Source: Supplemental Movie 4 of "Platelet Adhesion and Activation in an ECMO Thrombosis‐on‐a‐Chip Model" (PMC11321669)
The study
The authors draw human whole blood through small PDMS channels whose base is a plastic used in ECMO (extracorporeal membrane oxygenation) circuits, polyvinyl chloride or polycarbonate, and film platelets on the plastic in real time at ECMO-like shear rates.

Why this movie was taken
It belongs to the platelet activation experiments, done with heparinised blood from healthy donors at 37 °C by confocal microscopy (40x). Cyan: platelets (DiOC6(3) dye). Magenta: PAC-1 antibody, which binds activated GPIIb/IIIa. Yellow: antibody to P-selectin, a membrane protein released from platelet alpha granules on activation. Two panels, both paused flow: left 1000 to 0 to 1000 s⁻¹, right 3000 to 0 to 3000 s⁻¹. Flow runs left to right; in the protocol it is on at 0–2 min, paused at 2–4 min and on again at 4–10 min. Which plastic is shown is not stated on the frames. The printed clock, read as min:s, runs from 00:00 to about 10:00; scale bars 10 µm. White arrowheads and text are added by the authors.

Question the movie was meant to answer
Where and when do the two activation markers appear relative to the platelets, and does this differ between the two shear rates?

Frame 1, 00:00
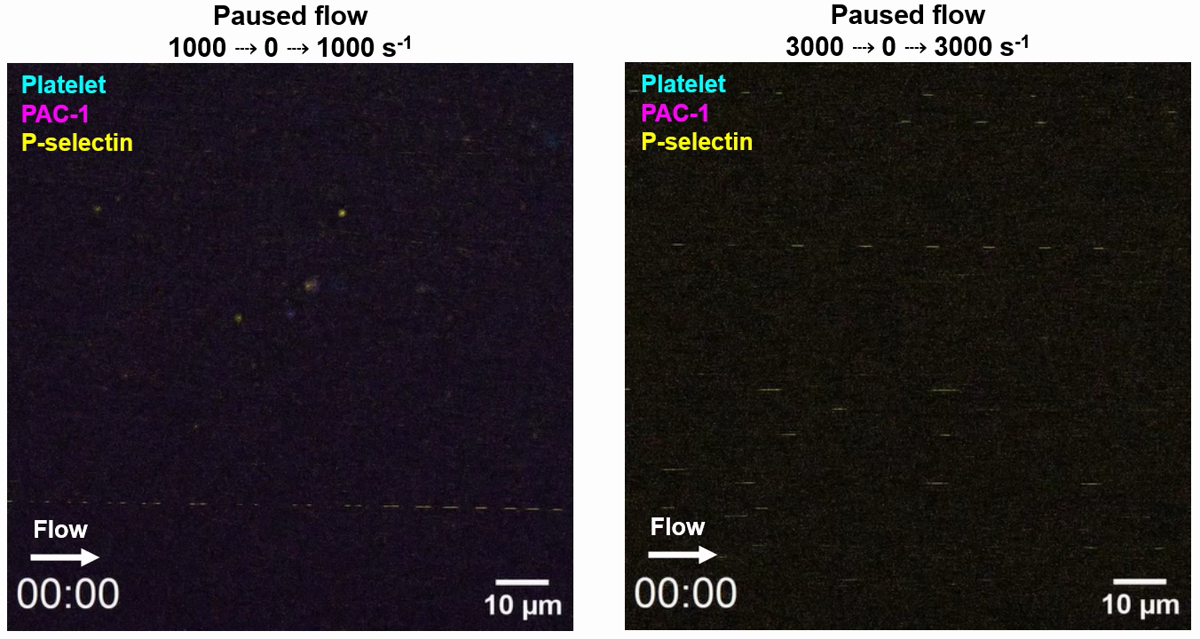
Human platelets are being carried in heparinised whole blood over bare circuit plastic, with no vessel wall or collagen beneath them. On such surfaces, plasma proteins are known to adsorb within seconds. Fibrinogen then offers a ligand for GPIIb/IIIa, and von Willebrand factor captures platelets through GPIb, increasingly so at high shear. Bound platelets can signal inward, switching GPIIb/IIIa to the open form that PAC-1 recognises, and may then fuse alpha granules with the plasma membrane, exposing P-selectin. Heparin restrains thrombin but does not block adhesion itself. Stopping the flow will remove drag and washout, so bonds can mature and released ADP and thromboxane could linger; restarting it tests which attachments hold.

At the start, neither surface carries a platelet layer. At 1000 s⁻¹ only a few isolated spots sit on the plastic, mostly positive for P-selectin, one also with PAC-1 signal, and the platelet dye is barely detectable. They are about platelet size or smaller, so they could be a few pre-activated platelets, fragments or antibody clumps. At 3000 s⁻¹ I see no clearly attached cells. The dashes aligned with flow in both channels are probably labelled cells or particles sweeping past during the scan.

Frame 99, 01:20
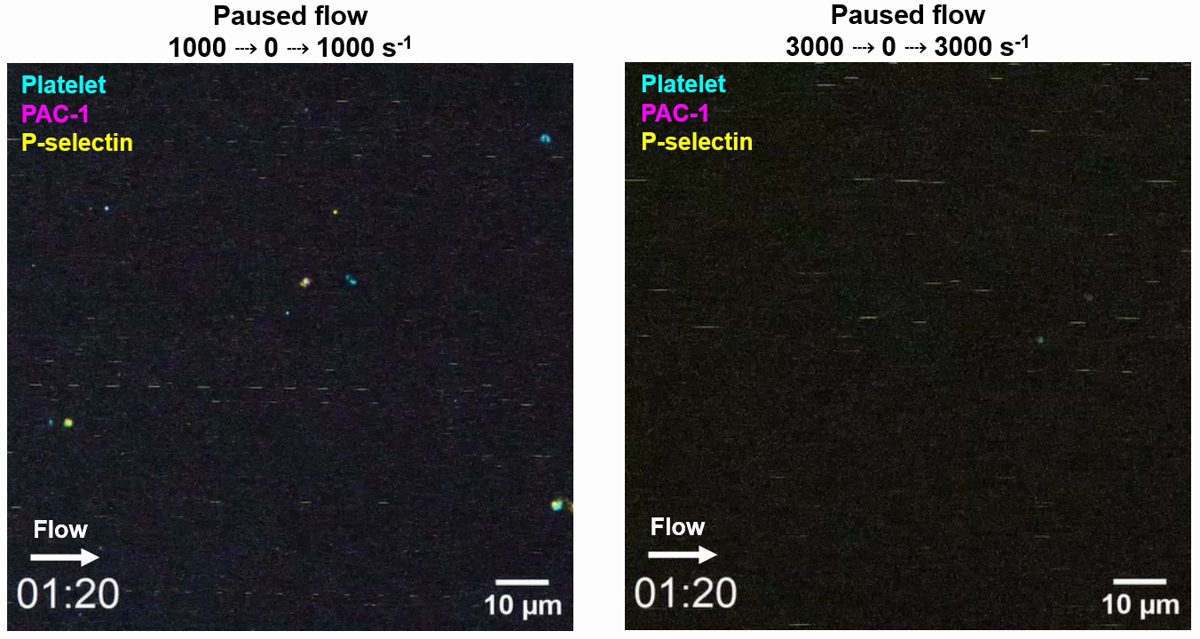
Platelets are attaching sparsely and often only briefly, with no recruitment into aggregates yet. At 1000 s⁻¹ a dye-positive platelet fringed with P-selectin held just downstream of the central PAC-1- and P-selectin-positive spot by 00:10. At 00:20 one sat about 4 µm farther along with a second behind it, and both were gone by 00:25. Another touched down beside the spot at 00:55, had apparently moved about 4 µm downstream by 01:00, then shifted only about 2 µm more by 01:20. This stepping fits translocation on short-lived bonds, probably GPIb–von Willebrand factor, with early GPIIb/IIIa–fibrinogen contacts possibly slowing it. The central spot itself holds throughout, so it is firmly attached; its sharper signal may partly reflect better focus.

Activation does not simply follow time on the surface. A platelet near the downstream edge already shows P-selectin in its first frame at 00:55, and a bright P-selectin-positive spot appears upstream at 01:20, whereas a longer-resident dye-positive platelet near the downstream edge shows neither marker clearly. The new arrivals may have degranulated before landing, or within seconds of it.

At 3000 s⁻¹ only two tiny dye-positive spots persist, smaller than a platelet and without clear activation signal; stronger drag probably limits capture.

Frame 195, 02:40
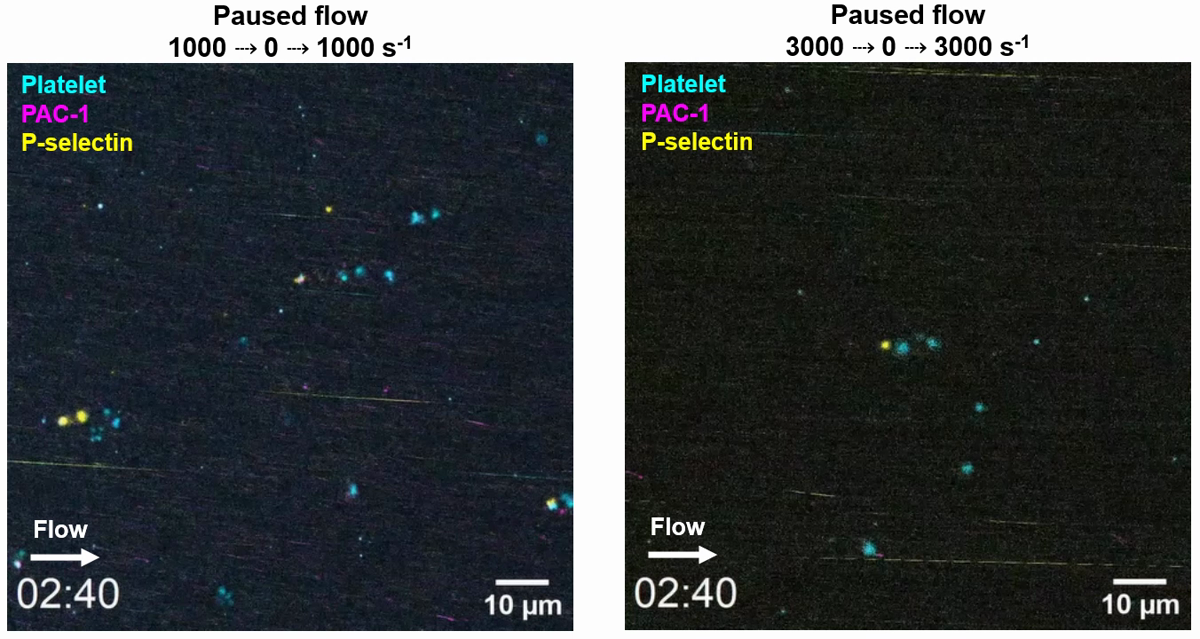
Attachment now outpaces loss. At 1000 s⁻¹ this starts before the scheduled pause: one platelet lands by 01:45, and the one downstream of the central PAC-1- and P-selectin-positive spot, present at 01:20, stays. Another appears to slide about 6 µm downstream between 02:00 and 02:10 and then stops for good, as expected when GPIb–von Willebrand factor translocation ends in a firm GPIIb/IIIa bond. By 02:15 platelets line up downstream of that spot and cluster beside P-selectin-positive bodies near the upstream edge. These bodies may seed capture through released ADP, bound fibrinogen or von Willebrand factor, or slower flow in their wake.

At 3000 s⁻¹, capture rises only around the time flow slows: a P-selectin-positive body settles by 02:20, and by 02:40 platelets sit just downstream and elsewhere. This fits drag as the limit; in the study's separate continuous-flow movie, 3000 s⁻¹ likewise leaves the middle of the channel almost bare. Lengthening, tilting streaks show blood still creeping.

Most new platelets lack clear activation signal; PAC-1 is sparse. The brightest P-selectin bodies carry little dye, perhaps because DiOC6(3) needs membrane potential, which spent platelets or fragments may have lost.

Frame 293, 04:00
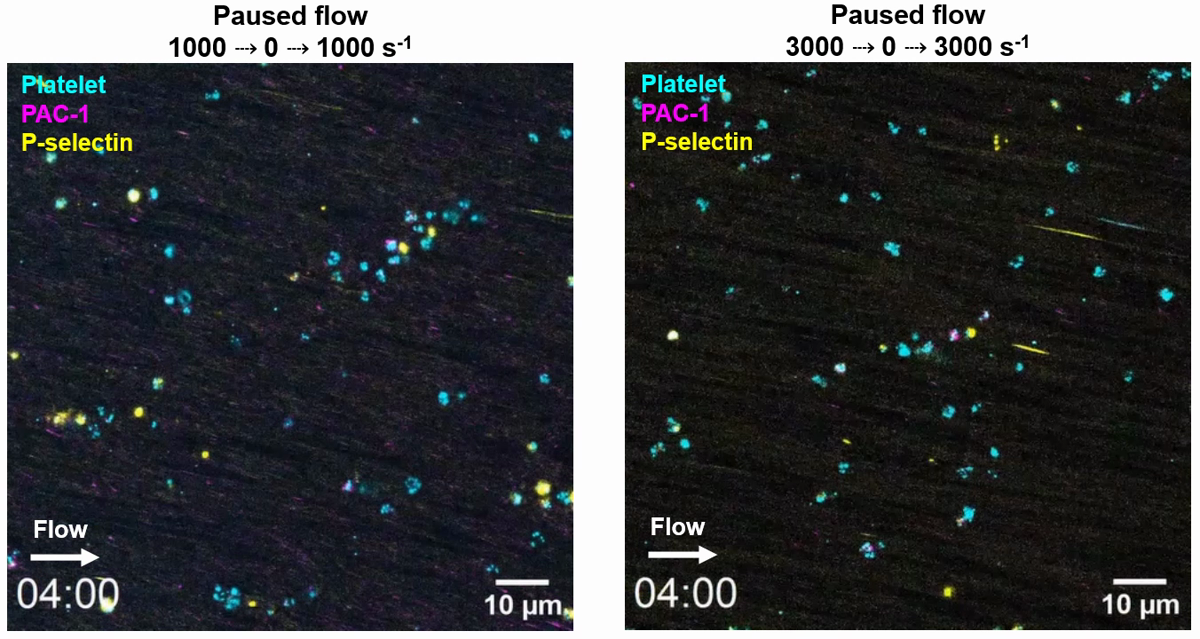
Near-stasis is letting platelets accumulate and stay put. From about 02:50 newcomers settle across both surfaces, and most remain in place through 04:00. The channel set to 3000 s⁻¹ has largely caught up with its neighbour in platelet-covered area, strengthening the case that drag had limited capture. Short, tilted streaks show a residual creep still delivering cells. At 1000 s⁻¹ the platelets near the central spot have grown into a loose oblique chain, though many also attach alone.

The two markers arrive by partly different routes. P-selectin bodies mostly appear already bright, and similarly labelled particles drift past, so many were probably degranulated before capture; some also carry PAC-1 and dye from their first frame. PAC-1 does both. In the central group of each field a platelet is already PAC-1-positive when it first appears at about 03:00, whereas on one resident in each field's lower half, settled since about 02:35–02:40, PAC-1 signal roughly doubles by 04:00 without clear P-selectin. The second pattern fits GPIIb/IIIa activation after attachment, probably helped by surface contact and lingering ADP or thromboxane.

Most platelets still show neither marker clearly. Ring-like dye in some may reflect early spreading or organelle distribution.

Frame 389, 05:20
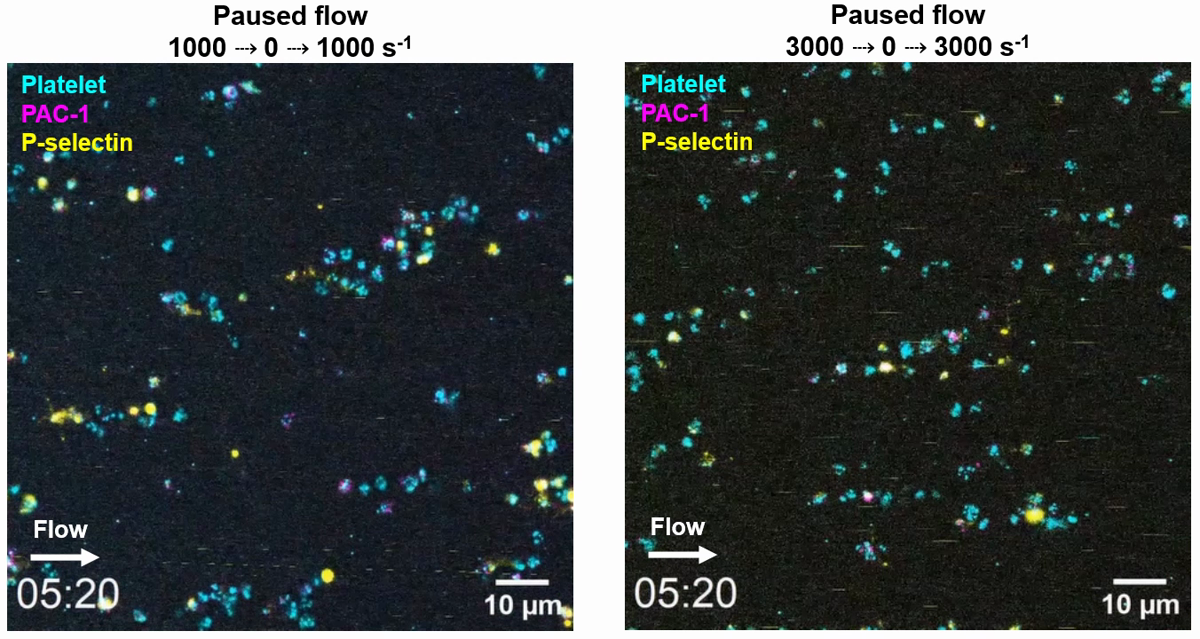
Restored flow is now building the deposits rather than clearing them. Most platelets present at 04:00 hold their places, so many bonds formed near stasis withstand even 3000 s⁻¹, probably through GPIIb/IIIa holding adsorbed fibrinogen or von Willebrand factor. Streaks realign with flow by about 04:10 at 3000 s⁻¹, but only between 04:25 and 04:40 at 1000 s⁻¹.

Capture at 3000 s⁻¹ continues, mostly from 04:25, with newcomers forming flow-aligned rows beside residents. Drag alone therefore does not set capture: the surface appears primed, perhaps by resident platelets, adsorbed protein or released agonists. At 1000 s⁻¹ newcomers mainly enlarge existing groups.

PAC-1 signal strengthens on several residents at 1000 s⁻¹, including one beside an upstream P-selectin body. Other platelets bring it with them: one at each shear rate is PAC-1-positive in its first frame, at 04:40–04:50. Residents also begin to show P-selectin in place at 1000 s⁻¹. Thin P-selectin-bearing material appears downstream of the central spot by 04:10, and an upstream platelet whose PAC-1 had risen gains a P-selectin patch from about 04:30. At 3000 s⁻¹ a faint P-selectin strand forms beside the central group from 05:00.

Whole P-selectin bodies are less secure: a large one at 1000 s⁻¹ is lost by 04:35, and another leaves at 3000 s⁻¹, while others arrive already bright. Two at 1000 s⁻¹ briefly appear as hollow rims, as expected for P-selectin on the outer membrane of a rounded cell, though focus could contribute. Most platelets still lack clear activation signal.

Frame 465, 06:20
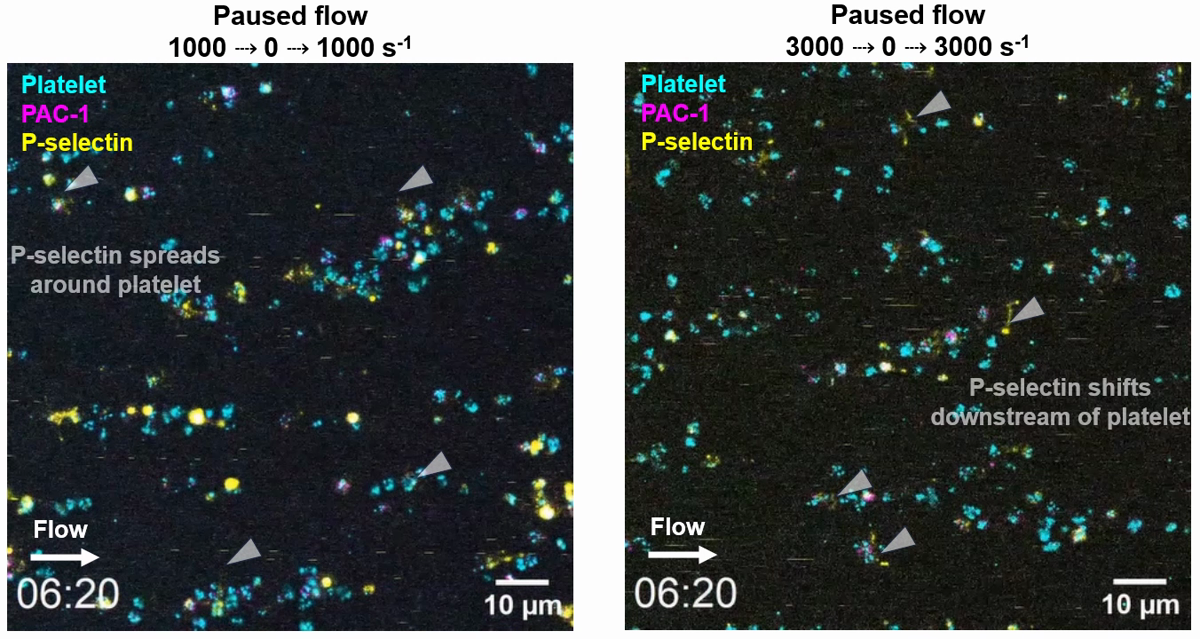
More residents are displaying P-selectin in place, adding to the already bright bodies that arrive from the blood. At 1000 s⁻¹ faint P-selectin surrounds several attached platelets, as the authors mark, and the patches formed earlier along the central chain and upstream of it brighten. At 3000 s⁻¹ the marked platelets carry it on their downstream side, although no downstream bias is yet clear across the field. Beside the central group, the strand that began to show at 05:00 strengthens from about 05:50; it joins a captured P-selectin body to a second fixed point about 5 µm across the flow, and lies a few micrometres downstream of a PAC-1-positive resident. P-selectin spans the membrane, so this material is probably spread membrane, tethers or shed vesicles. Drag may draw it downstream, but the strand's course across the flow means surface anchoring must also matter. PAC-1 signal stays mainly on platelet bodies.

Bright bodies still come and go. At 3000 s⁻¹ the large one in the lower deposit is gone by 05:25, a smaller one appears for a single frame at 05:30, and a third, seen at 06:00, has shifted downstream by 06:15. Platelets nevertheless gather there until about 06:00 before the cluster loosens, so platelet–platelet contacts evidently hold without a resident body but remain reversible. At 1000 s⁻¹ new bodies lodge from 05:50, and the central chain thickens.

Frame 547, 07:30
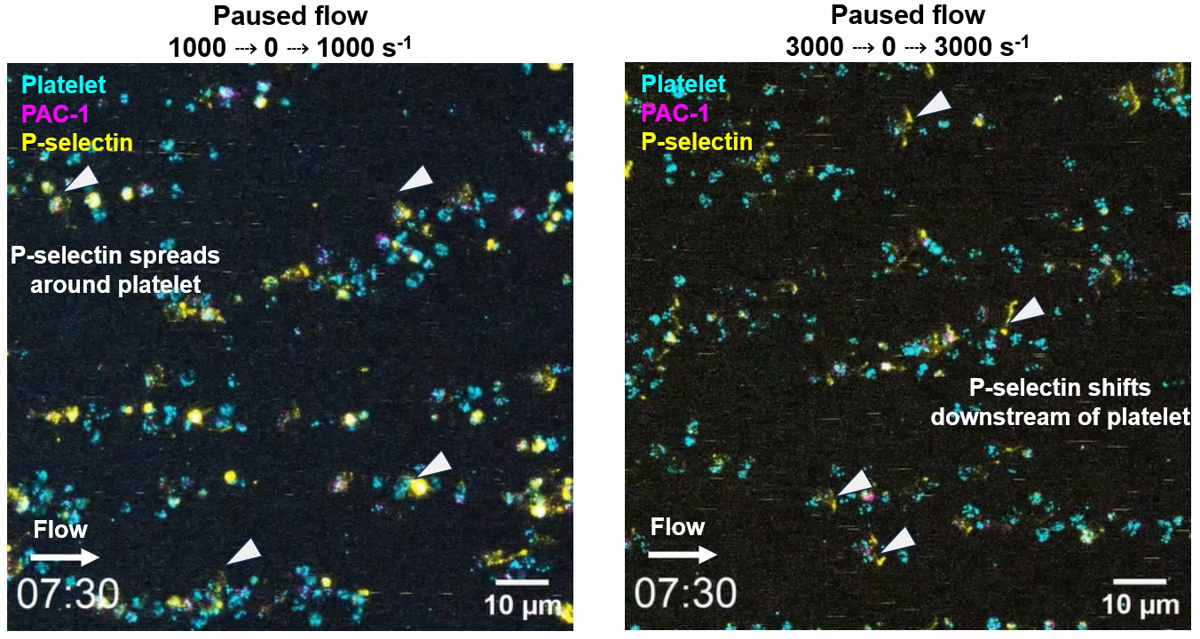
Attached platelets are progressing further through activation, with some now showing both markers in sequence. At 1000 s⁻¹, two relatively isolated residents below the central chain already carried PAC-1 signal and gain P-selectin beside them, one from about 06:20 and the other from about 06:40. It starts as a small crescent set off to the downstream side of the dye-marked body, so a downstream start is not peculiar to the higher shear. GPIIb/IIIa activation thus appears to precede granule release in these cells by minutes, although slower antibody binding could exaggerate the delay. PAC-1 on a platelet beside the central chain, rising slowly since about 05:00, is now plain.

Delivery from blood continues in parallel: bright P-selectin bodies lodge near the upstream edge by 06:45 and in a downstream platelet group by 07:15. The lower deposits thicken, while the central chain mainly rearranges.

At 3000 s⁻¹ platelet coverage changes little, but P-selectin strengthens as strands and patches, and by about 06:50 it lies measurably downstream of the platelet dye across the field. The strand beside the central group persists, supporting anchored membrane or tethers. Growth and activation are therefore partly separable; shear probably shapes where exposed P-selectin ends up.

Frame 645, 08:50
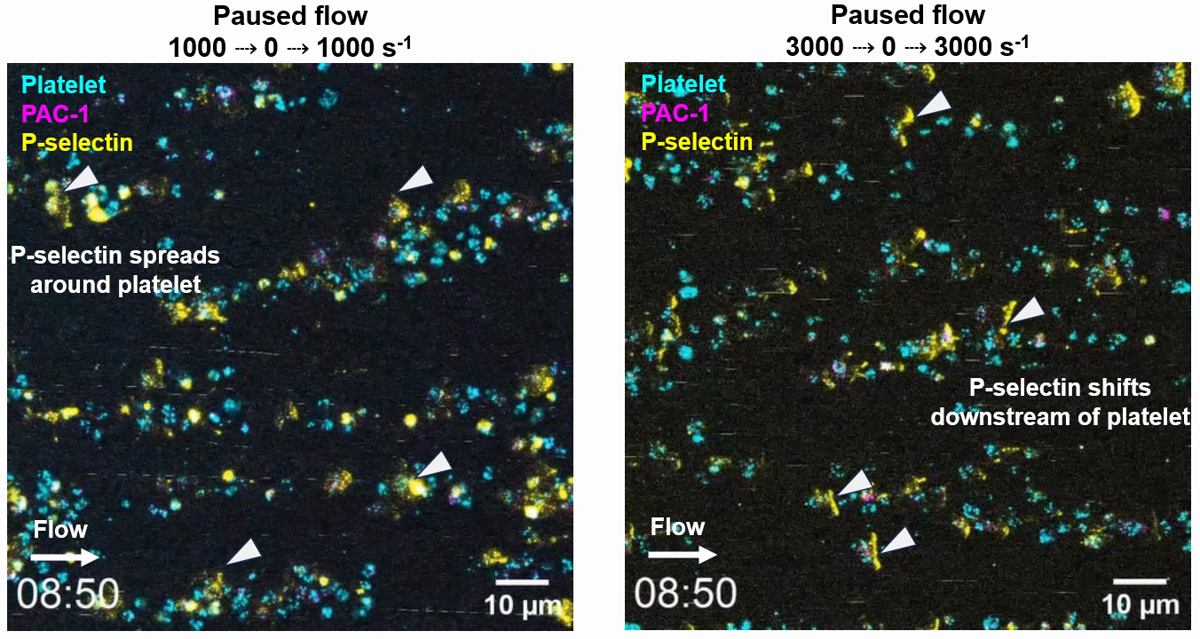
Attached platelets are now spreading P-selectin-bearing membrane over the plastic, in different patterns at the two shear rates, while PAC-1 coverage barely changes. At 1000 s⁻¹, a crescent near the downstream edge fills into a speckled patch by about 08:20, the two crescents below the central chain also fill in, and upstream bodies broaden. Patches about twice a resting platelet's width fit spreading after granule release. Downstream of the central chain, a PAC-1-positive resident gains faint P-selectin, again suggesting integrin activation first. Platelets continue to join the chain.

At 3000 s⁻¹, P-selectin strengthens into short bars or arcs on the downstream side of several platelets, lying across the flow. Beside one PAC-1-positive resident, two separate deposits join into a bar about 7 µm long by 08:50. Drag-drawn tethers should trail along the flow, so an anchored downstream membrane margin seems likelier, with P-selectin perhaps swept there. On immobilised von Willebrand factor, force-triggered P-selectin likewise starts on part of the platelet surface and then extends (PMC8204100). PAC-1 remains sparse, though a platelet bearing it arrives near the downstream edge at 07:35. A dye-bright newcomer creeps about 9 µm between 08:10 and 08:50, past the end of an upstream strand, consistent with GPIb–von Willebrand factor translocation.

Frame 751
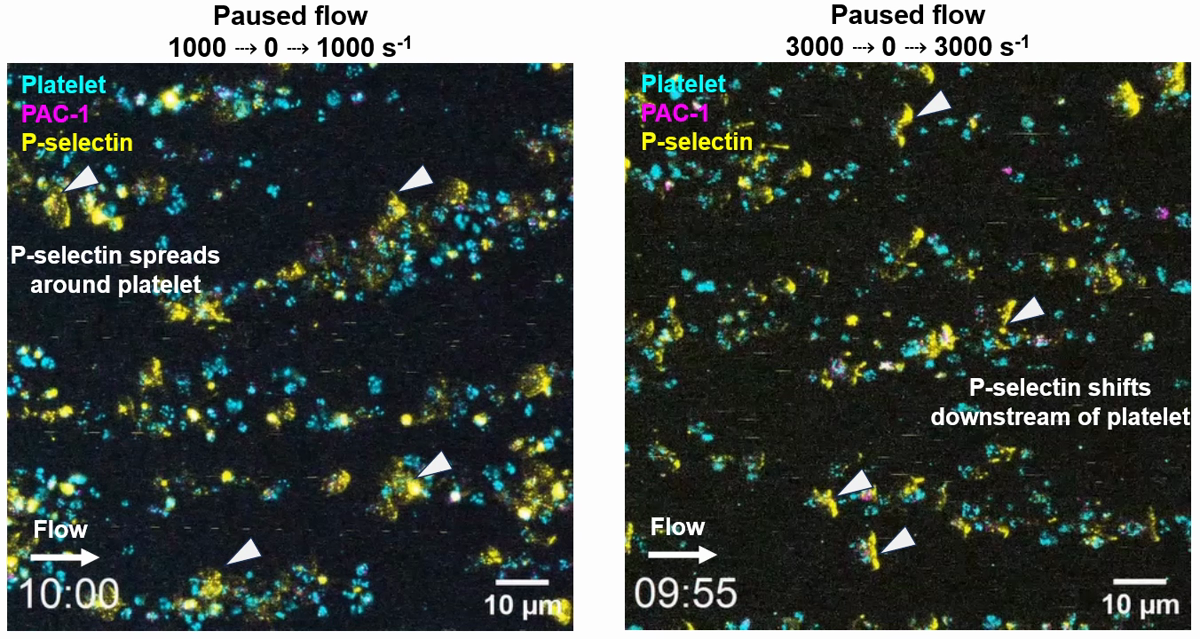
Attached platelets keep redistributing P-selectin while their numbers rise only modestly. At 1000 s⁻¹ the arrowed upstream platelet's patch rounds out by about 09:30. A PAC-1-positive resident farther downstream in the same row, with only a faint halo at 08:50, gains a speckled P-selectin patch on its downstream side by 09:40, again placing integrin activation before granule release. Patches also broaden along the central chain, consistent with exposed membrane spreading over plastic. A large, already bright body lodges in the upstream top row by 09:05 and stays, so blood still supplies degranulated material.

At 3000 s⁻¹ the arrowed downstream arcs hold position and some thicken, supporting an anchored margin over free tethers; drag probably biases P-selectin there. A bright body joins upstream of the central group at 09:10, PAC-1 strengthens a little on a nearby platelet, and another small platelet arrives PAC-1-bright at 09:00. The creeping newcomer slows sharply without stopping.

PAC-1 remains patchy at both rates. Because it competes with fibrinogen for GPIIb/IIIa, sparse signal may understate integrin activation. The clearest difference between these two fields is therefore P-selectin's location: mostly around platelets, with only a weak downstream bias, at 1000 s⁻¹, and strongly on their downstream side at 3000 s⁻¹.

